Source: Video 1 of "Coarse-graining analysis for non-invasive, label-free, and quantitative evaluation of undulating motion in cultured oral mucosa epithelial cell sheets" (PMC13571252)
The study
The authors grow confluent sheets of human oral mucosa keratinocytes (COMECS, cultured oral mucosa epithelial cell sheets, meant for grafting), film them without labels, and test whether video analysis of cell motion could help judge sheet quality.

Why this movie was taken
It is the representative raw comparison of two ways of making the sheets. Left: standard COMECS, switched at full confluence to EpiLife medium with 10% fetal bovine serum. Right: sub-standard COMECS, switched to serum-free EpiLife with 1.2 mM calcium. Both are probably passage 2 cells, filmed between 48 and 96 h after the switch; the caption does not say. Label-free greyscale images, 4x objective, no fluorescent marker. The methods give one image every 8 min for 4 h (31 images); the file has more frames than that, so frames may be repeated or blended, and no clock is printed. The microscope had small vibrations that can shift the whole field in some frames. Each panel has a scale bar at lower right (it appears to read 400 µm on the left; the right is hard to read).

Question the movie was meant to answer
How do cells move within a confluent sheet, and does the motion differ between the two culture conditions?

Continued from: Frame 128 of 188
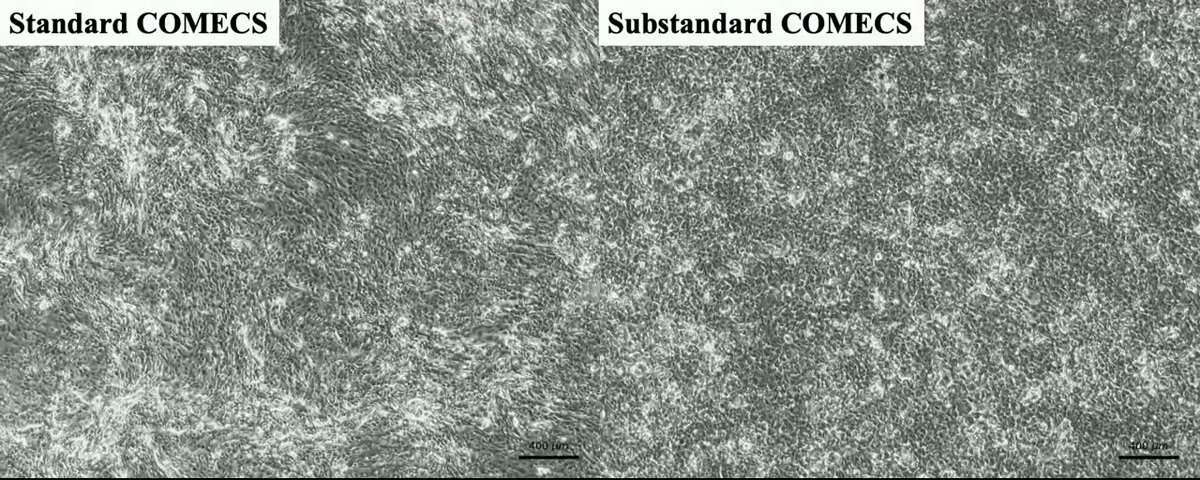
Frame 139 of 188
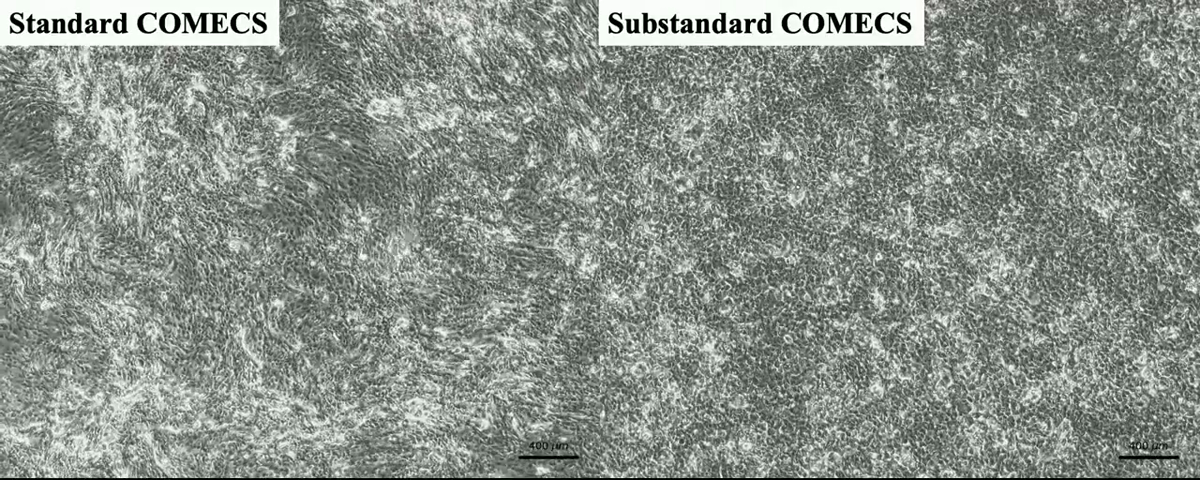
The standard keratinocytes stream about 16 µm through two more imaging steps. The slender streak of elongated cells moves about 18 µm toward the lower edge with its short bright rod and nearby bright cells in roughly the same arrangement, as expected for a patch crawling together. The fan of parallel cells goes only about 6 µm, so fast and slow domains are still sliding relative to one another. A lens-shaped streak lower in the sheet looks less distinct after the second step, perhaps from a small change in cell shape or height, or from focus.

The hazy bodies again move much farther. The haze that lay at the right edge is probably the one seen farther down that side after the first step, when another covers cells near the upper right. Both positions clear in the second step, leaving intact cell texture, and a new haze appears near the sheet's middle. If these are the same bodies they cover 700 to 900 µm per step, all toward the lower edge, which fits loose material carried by a shared, uneven current.

The sub-standard mosaic shows no clear rearrangement.

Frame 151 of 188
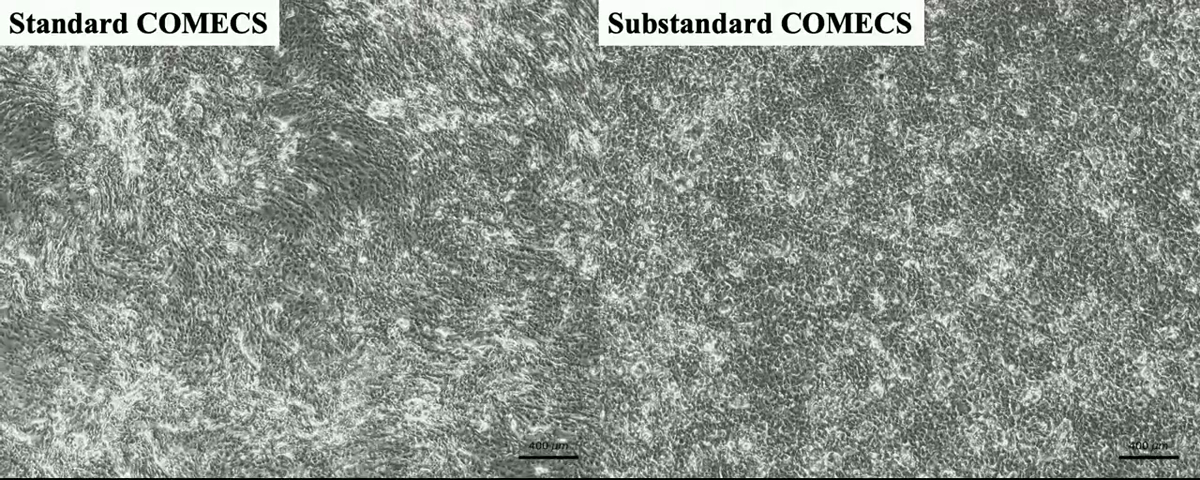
The standard keratinocytes stream about 17 µm through two more imaging steps. The curved streak moves about 22 µm, toward the lower edge and leftward, while the cells of the smoother area of parallel cells in the upper middle go only about 10 µm. The fan, the star-like bright cluster and the ring-shaped bright cells keep their surroundings because each is carried by its own patch, but patches separated by several hundred micrometres change their spacing. Cohesion is therefore local: close neighbours move as one, and distant groups shear past each other.

The largest displacement again probably lies above the cells. The haze near the sheet's middle shifts toward the lower edge by about 500 to 600 µm in each step, leaving intact cell texture behind it. That is far beyond the speed of the cells below, and fits loose cells or debris carried by the medium.

The sub-standard mosaic shows no clear rearrangement.

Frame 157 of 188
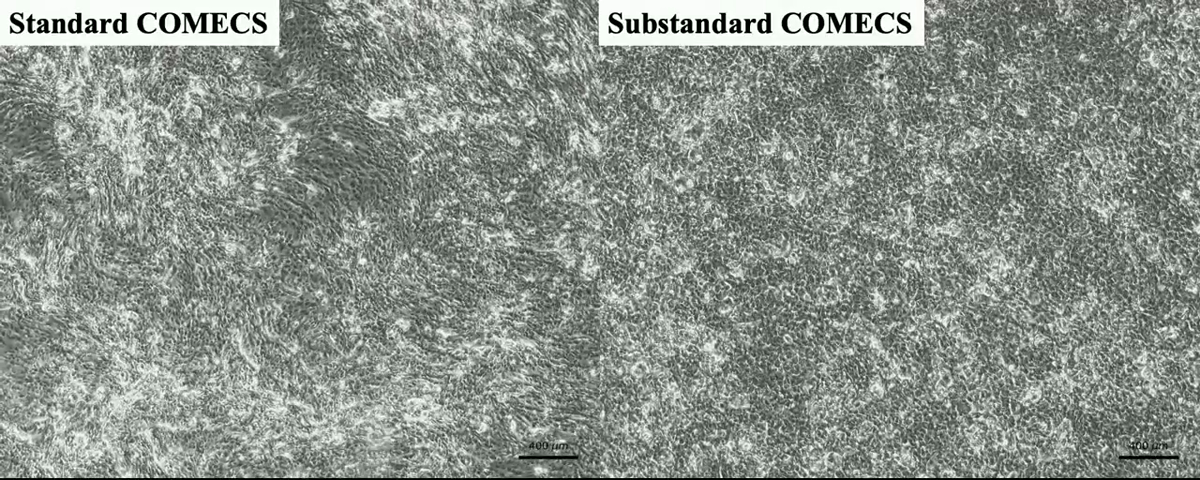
The standard keratinocytes move about 9 µm in the one imaging step of this interval, at its very end, again mainly toward the sheet's lower edge. The curved streak travels about 12 µm with the cells around it, while the paler-textured parallel cells of the upper middle go about 5 µm, so domains are still moving at different speeds and sliding relative to one another. The fine outlines between them are redrawn because the cells have moved, not only because they changed shape. The curved streak looks a little less crisp, which could be a small shape or height change, or focus.

The haze near the lower edge shifts farther toward that edge, by about 350 µm, less than in the last two steps. That still fits loose material above the cells, perhaps slowing or settling, but its blurred outline makes the distance uncertain.

The sub-standard mosaic again shows no clear rearrangement.

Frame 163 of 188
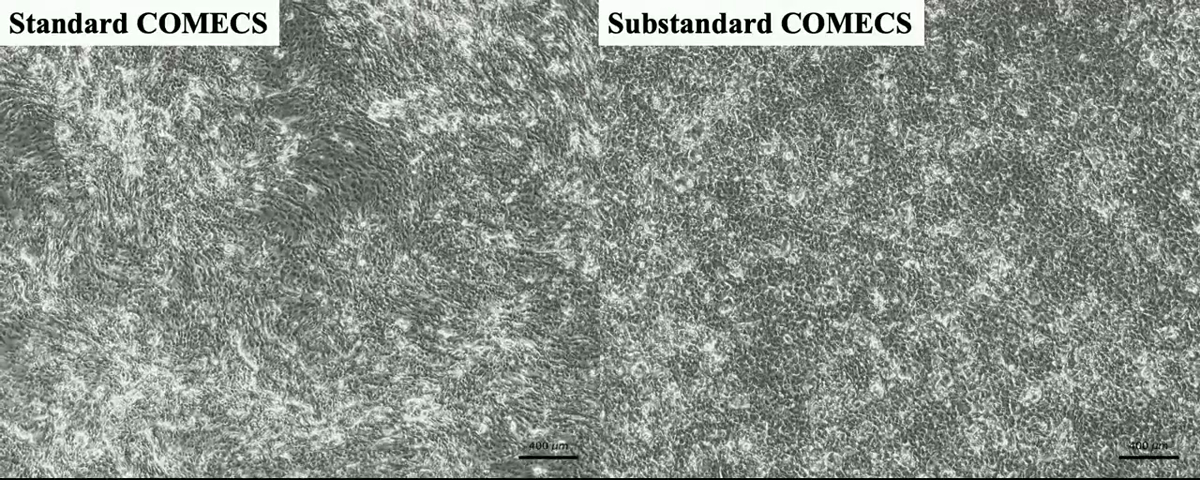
The standard keratinocytes move about 8 µm in one imaging step at the very end. Below the fan, elongated cells lie in nested arcs beside the curved bright streak, an arrangement that could suggest rotation. The arcs do move, about 10 µm toward the lower edge and leftward, but they travel as a block with almost no turning, and the curved streak goes with them at about 9 µm. The swirl-like pattern is therefore being carried by the stream rather than spinning. It may record earlier shear, or crowded, elongated cells aligning as they move.

A short bright rod within the arcs becomes fainter at the last step, and the star-like cluster looks less crisp. Several outlines soften together, so a slight focus change is as likely as cells flattening, and neither indicates death or division.

The sub-standard mosaic shows no clear rearrangement; its cells move about 0.2 µm relative to one another, close to the limit of what can be measured here.

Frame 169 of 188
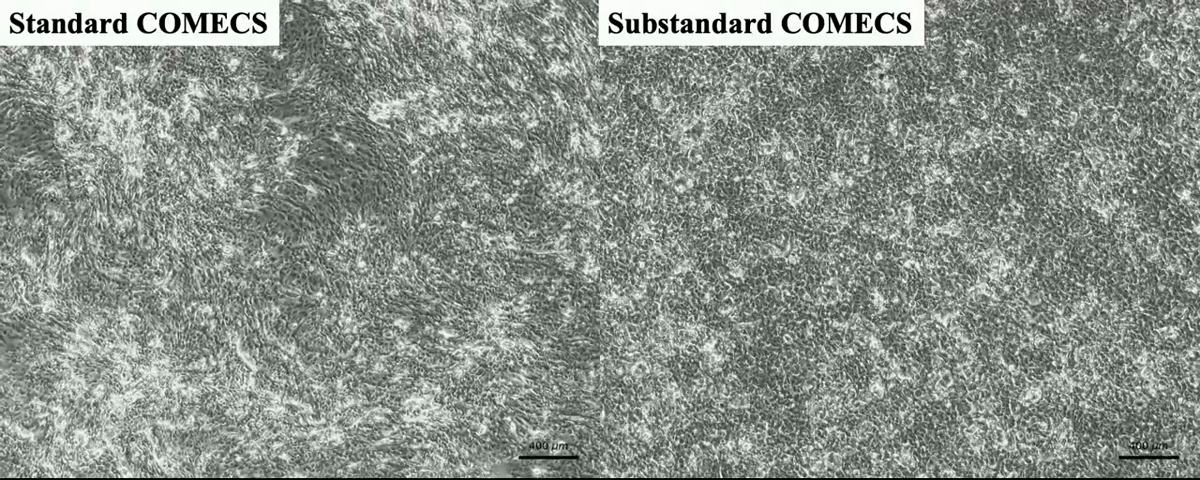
The standard keratinocytes move about 9 µm in a single imaging step at the very end. On the left of this sheet, vertical rows of elongated cells run down from a bright, disordered patch into cells lying at other angles. The rows move about 7 µm, roughly along their own length, and the curved streak below about 11 µm, while the ring-shaped cell beside the patch moves only about 4 µm. Cells on the inner side of the rows go faster than those nearer the sheet's edge, so this boundary is a zone of shear, where differently aligned domains slide gradually past each other without opening a gap.

In the same step, a patch among the slanted cells below becomes brighter and coarser, and a smooth haze appears at the sheet's lower edge. A bright patch about 300 µm away toward the left edge clears at the same time, so the change among the slanted cells is probably one loose body that has moved, and the haze is probably loose material too.

The sub-standard mosaic shows no clear rearrangement.

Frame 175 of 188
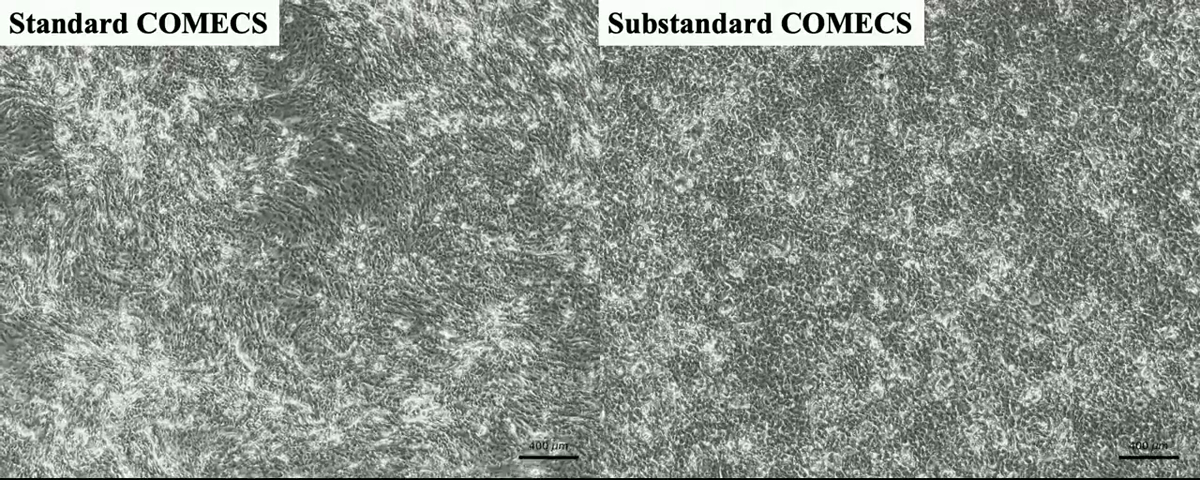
The standard keratinocytes move about 8 µm in a single imaging step at the very end, in the same directions as before. The vertical rows of elongated cells go about 7 µm and the curved streak below about 9 µm, each with its close neighbours.

That step also helps with the patch among the slanted cells that had turned brighter and coarser. Its coarse look goes within about one real image, and the cells' slanted, parallel texture shows again with its direction unchanged, which favours a loose body that has moved on. A slower brightening of this part of the sheet remains, however, and cells are converging on it from the surrounding streams, so some crowding or piling up there is also likely. The haze at the lower edge leaves its place in the same step and seems to reappear about 200 µm along that edge, as drifting material would.

The sub-standard mosaic shows no clear rearrangement.

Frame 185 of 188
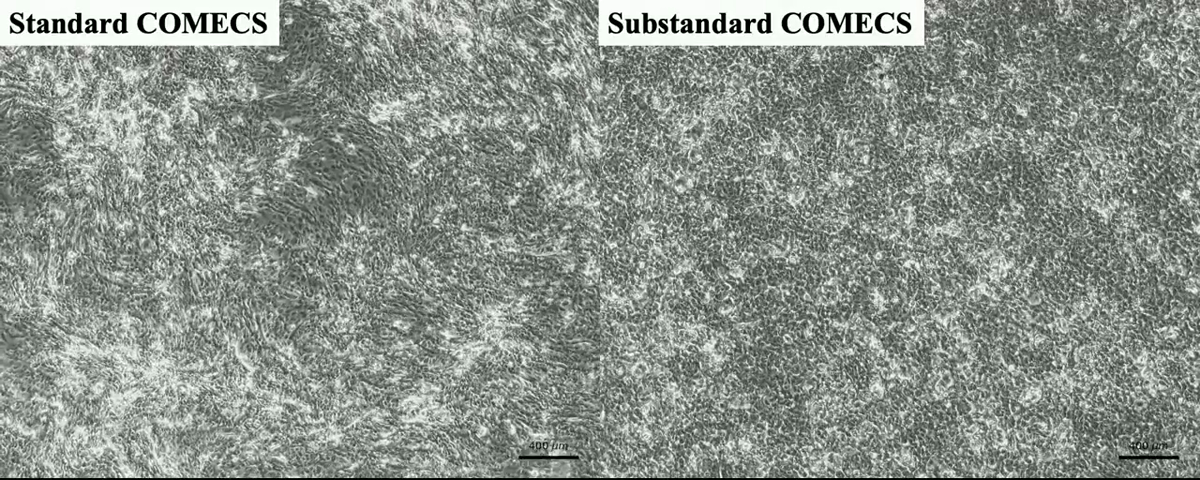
The standard keratinocytes move about 8 µm more in the one imaging step near the middle of the interval, still streaming mainly toward the sheet's lower edge. The vertical rows of elongated cells, the star-like bright cluster and the curved streak ride along with their neighbours. A compact bright patch below the cluster becomes more diffuse, with no gap left behind; overlying material moving off, a height change or focus could each explain it, so I would not call it cell loss.

At the end of the recording the flow has not stopped. Cells of this sheet have typically been carried more than 200 µm from where they began, along fairly straight paths, while most close neighbours stayed together. The standard sheet therefore behaves as a crowded but fluid, collectively crawling layer, not a jammed one.

The sub-standard mosaic has kept its cells within about 10 µm of their starting places. The contrast in motion is large, but the movie alone cannot assign it to calcium, serum, adhesion or packing.

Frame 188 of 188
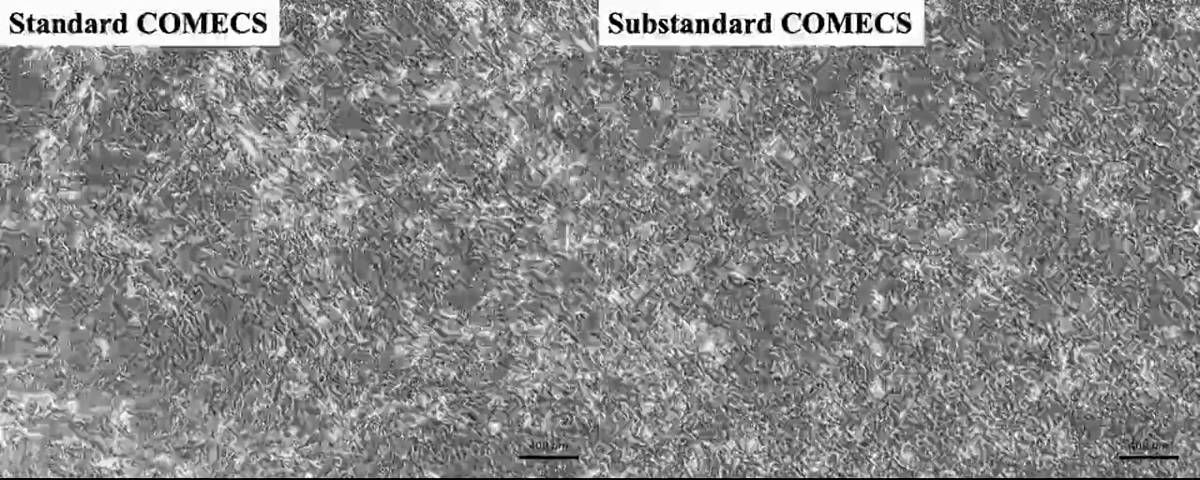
Neither sheet shows a cell event that can be read in this last stretch. Cell outlines break into blocky fragments across both panels at once, and beneath the blocks the bright patches of both sheets match those of the opening image. Streams that took 4 h to carry cells more than 200 µm could not be undone within a few frames, so this is a degraded return to the start of the recording, not dissociation, death or a burst of motility. The last usable view of the cells is the previous one.

Up to that point, the standard keratinocytes streamed together at about 60 µm/h while close neighbours mostly kept together, and the sub-standard mosaic showed little detectable movement. Crowding alone did not arrest the standard sheet, which is also full of cells, so the sub-standard cells are probably limited by weaker traction, stronger attachment, tighter packing or some combination. Junctions are not labelled here and their role is inferred. Separating serum from calcium would need further culture conditions.

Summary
Oral mucosa keratinocytes in a confluent sheet can move only by sliding past or pulling on neighbours, with traction set against crowding and adhesion. The file holds 31 distinct images, so times assume 8 min between them.

The standard sheet streams throughout. Its cells move about 50 µm/h in the first hour and about 63 µm/h later, and most end 110 to 290 µm from where they began, along nearly straight paths. The net drift is toward the sheet's lower edge, but neighbouring regions differ in speed and direction, and cells near the left edge move against it. Each 8 min step is less than a cell length and landmarks ride with their cells, which hides the flow from step to step; frames 1, 55, 104 and 157 (about 0, 72, 136 and 208 min) show it. The sub-standard cells stay within about 10 µm of their starting places for 4 h.

Hazy bodies crossing the standard sheet at hundreds of micrometres per image were probably loose material. Frames 187 and 188 are a degraded return to the opening image, not cells reversing their movement.

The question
The movie answers it for these two fields. Standard cells move collectively: motion is shared over a few hundred micrometres, directions persist for more than an hour, and most neighbours about 80 µm apart stay at a similar distance while travelling more than 200 µm. Sub-standard cells barely move. A stage drift cannot explain opposed streams within one sheet, and passing material cannot explain steady movement of cell outlines everywhere, although part of the shared drift could be instrumental.

Why they differ is open. In skin-derived HaCaT keratinocyte sheets, serum after starvation sets off long-range collective migration, and removing calcium lowers its order rather than its speed (PMC6131553). In oral keratinocytes, EGF signalling raises motility (PMC10392064). Both fit a role for serum, but one field per condition cannot show reproducibility or separate serum from calcium, adhesion, traction or packing.

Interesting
1. Where streams converge, the standard sheet brightens, and where they diverge it darkens; across the field the two go together closely (correlation about -0.8 between spreading and brightening). Bright patches probably mark cells being crowded, thickened or piled up by the flow. Confidence is high for the link and moderate for thickening. Confocal height imaging with nuclear and differentiation markers would test whether flow helps to stratify the graft.

2. A smoother, darker domain of curved, parallel cells grows in the upper middle of the standard sheet, prominent by frames 104 and 157. Cells flow outward from it, at first at 0.3 to 0.4 per hour, so it is probably spreading or thinning rather than going out of focus. What starts the outflow is unknown; traction maps and nuclear density would help, as would varying serum and calcium separately.

3. Drifting bodies appear over the standard sheet, with none evident over the other. They might be shed cells, since dense oral keratinocyte cultures under a special feeding regime release living cells into the medium (PMC3441704), or just uneven washing. Confidence is low. Collecting and staining the floating material for keratins and viability, across replicate cultures washed alike, would distinguish these.

